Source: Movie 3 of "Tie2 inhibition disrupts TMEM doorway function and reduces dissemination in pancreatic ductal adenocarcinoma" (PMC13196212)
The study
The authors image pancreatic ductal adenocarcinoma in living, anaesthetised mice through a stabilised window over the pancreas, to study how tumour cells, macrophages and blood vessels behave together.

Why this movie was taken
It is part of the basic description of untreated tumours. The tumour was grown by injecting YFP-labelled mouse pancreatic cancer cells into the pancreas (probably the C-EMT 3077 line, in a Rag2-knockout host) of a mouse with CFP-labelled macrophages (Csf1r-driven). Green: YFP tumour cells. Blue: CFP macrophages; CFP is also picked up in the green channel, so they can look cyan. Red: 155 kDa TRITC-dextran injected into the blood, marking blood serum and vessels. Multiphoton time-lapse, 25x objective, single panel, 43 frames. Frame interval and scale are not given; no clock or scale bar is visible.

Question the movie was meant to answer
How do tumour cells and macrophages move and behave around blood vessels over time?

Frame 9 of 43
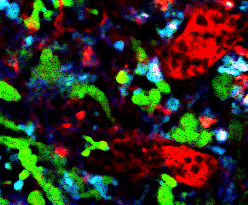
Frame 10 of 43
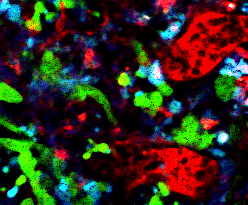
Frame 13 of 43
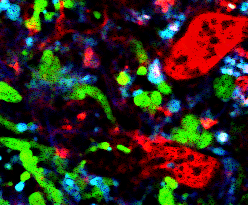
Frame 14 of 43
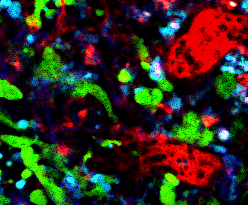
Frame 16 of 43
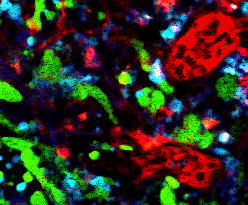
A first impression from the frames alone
Small YFP bodies travel in file through a stretch that earlier held dextran, and round up within the vessel outline. Seen: successive small YFP bodies follow one path in one net direction. They are rods, beaded or Y-shaped in the dim stretch (frames 9-24). The bodies within the dextran-rich outline are mostly round (frames 25-43), and three are there at the end. The path crosses tissue that held dextran in frames 1-8. Inference: the train may already be inside, or along the wall of, a poorly perfused lumen, so the movie could show intravascular crawling rather than an approach to a vessel. The rod-to-disc change would fit release from confinement. Because the bodies are much smaller than neighbouring tumour cells, they may be tumour fragments, YFP-loaded phagocytes, or thin sections of larger cells. Identity and depth are not established.

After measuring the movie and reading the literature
Small tumour bodies enter vessel and look round
In a living mouse pancreatic tumour, small green tumour bodies pass a macrophage spot, move slowly along a dim stretch of vessel and look round once in the bright blood, which the paper reports as tumour cells entering the bloodstream; whether they are whole cells or pieces cannot be told.

What could not be tested comes first. The movie has no depth, endothelial, nuclear or death information, so lumen entry and the identity of the bodies are inferred. The one available test of "pieces of one cell" went against a simple version.

The first reader saw small YFP bodies move in file into a vessel and look round there. That is confirmed. After alignment, a kymograph shows bodies going right along one path at about 2.5 px per frame, about 1 um/min by scales read from Fig 1C and movie 8. Two of three bodies in dextran were followed in from the dim stretch; the largest disc appears at frame 25 with no visible approach. Median aspect ratio is 1.53 in the dim stretch and 1.16 in dextran at equal area, but some bodies are already round before entry, so release from confinement is untested.

The path did hold dextran earlier. Its red falls from 77 to 33 around frame 9 while both bright lumens hold level: a local loss of perfusion or a local depth shift. Corrected red in the discs is lower than in the lumen, but with saturated green this is weak. I put entry into or along the vessel at 65-70%.

A small CFP spot stays near the path. In two clear episodes, YFP appears beyond it. In frames 11, 12 and 14 one component spans it, and Supplementary Material 8, apparently the same event in 3D, shows a neck and then a free rod. This suggests pieces leaving a larger body. Against it, only about half of the area lost on the near side is recovered beyond the spot; at frames 27-28 most of a body seems to pass; total YFP drops by about half between frames 8 and 19; and the last body never passes. Bodies of 7-8 um are small, but other small YFP profiles exist. I put fragments of any kind at about 25%, below whole small cells at 40%.

The paper reports the event: YFP cells stream to a CFP macrophage and intravasate at a TMEM doorway. Fig 1C arrows a rod and then two round bodies, and Fig 7 draws an elongated cell becoming a round cell in the lumen. So the main finding is in the source paper. The speed, the dextran loss and the doubt about whole cells were not found there, nor in the papers that I opened; the search was short. There is one event, in one field, with no independent repeat in three other movies. The raw z-stack with a nuclear label would decide whether each disc is a cell.

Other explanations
1. Whole small tumour cells in single file (the paper's reading), about 40%. For: one path, similar sizes, most of a body passing at 27-28. Against: about 7-8 um bodies (60-80 px2) are smaller than many YFP profiles (250-650 px2), though profiles of 139-177 px2 exist.
2. Pieces budded from one or a few cells, about 18%; debris from a dying cell, about 9%. For: neck then separation in 3D, spanning component in 2D, falling near-side area. Against: about half of the lost YFP area is not recovered; bodies stay bright for many frames, against debris.
3. YFP-loaded leukocytes, about 10%. For: size, Y and rod shapes. Against: blue near 0 in most bodies, but neutrophils would lack CFP too.
4. Change of optical section as the main cause of rounding or of apparent separation, about 15%. For: the largest disc appears in one frame, the rod is lost at frame 14 and seen again at 15-16. Against: 2 continuous tracks and the 3D rendering.
5. Other, about 8%.
Separate question, lumen or not: bodies above or below an intact vessel about 20-25%, moving along the wall not excluded.
Image drift: rejected.

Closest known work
Nearest: PMC13196212 (source, opened): the same event as intravasation at a TMEM doorway. Left as new: only measurements (about 1 um/min, aspect 1.53 to 1.16, local dextran loss) and the untested question of whether bodies are whole cells.
PMC8674234 (opened, passages): breast tumour cells with macrophages and TMEM doorways in MacBlue mice; passages returned do not describe pieces or shape change.
PMC13389255 IntravChip (opened, passages): a tumour cell with a bleb-like protrusion into the lumen, in vitro; no train or separation.
PMC12905855 (opened, passages): review of large vesicles; in vivo tracking called an open gap.
PMC4484459 (not opened, abstract): large oncosomes of 1-10 um from membrane blebs; size range includes these bodies.
PMC9618776 (not opened): pinching off in basal extrusion in zebrafish; not vascular.
From memory only, a lead: tumour cytoplasts in lung vessels (Headley 2016), not returned by a check.

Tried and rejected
Drift or splice: rejected.
YFP conservation across the CFP spot: first count seemed to show a trade, but its far side included a persistent YFP patch at x~199 and the untraced disc. Recounted per body at two thresholds: only about half of each near-side loss is recovered, so budding from one cell is not supported as stated first.
Later body at frames 36-43 as a further passage: withdrawn; it stays with the spot.
Flow from red texture: lag-1 correlation 0.29, lag-10 0.15-0.19, the same in both vessels, v 0.87 in static tissue; flow not resolved.
Red exclusion as a depth test: only suggestive; green is saturated, bleed-through ratio ranges 0.17-0.44, and my first lumen percentile had a biased cut, redone in a check.
Bleaching as cause of the frame 9 dextran fall: rejected, bright lumens held level then; a local depth shift is not excluded.

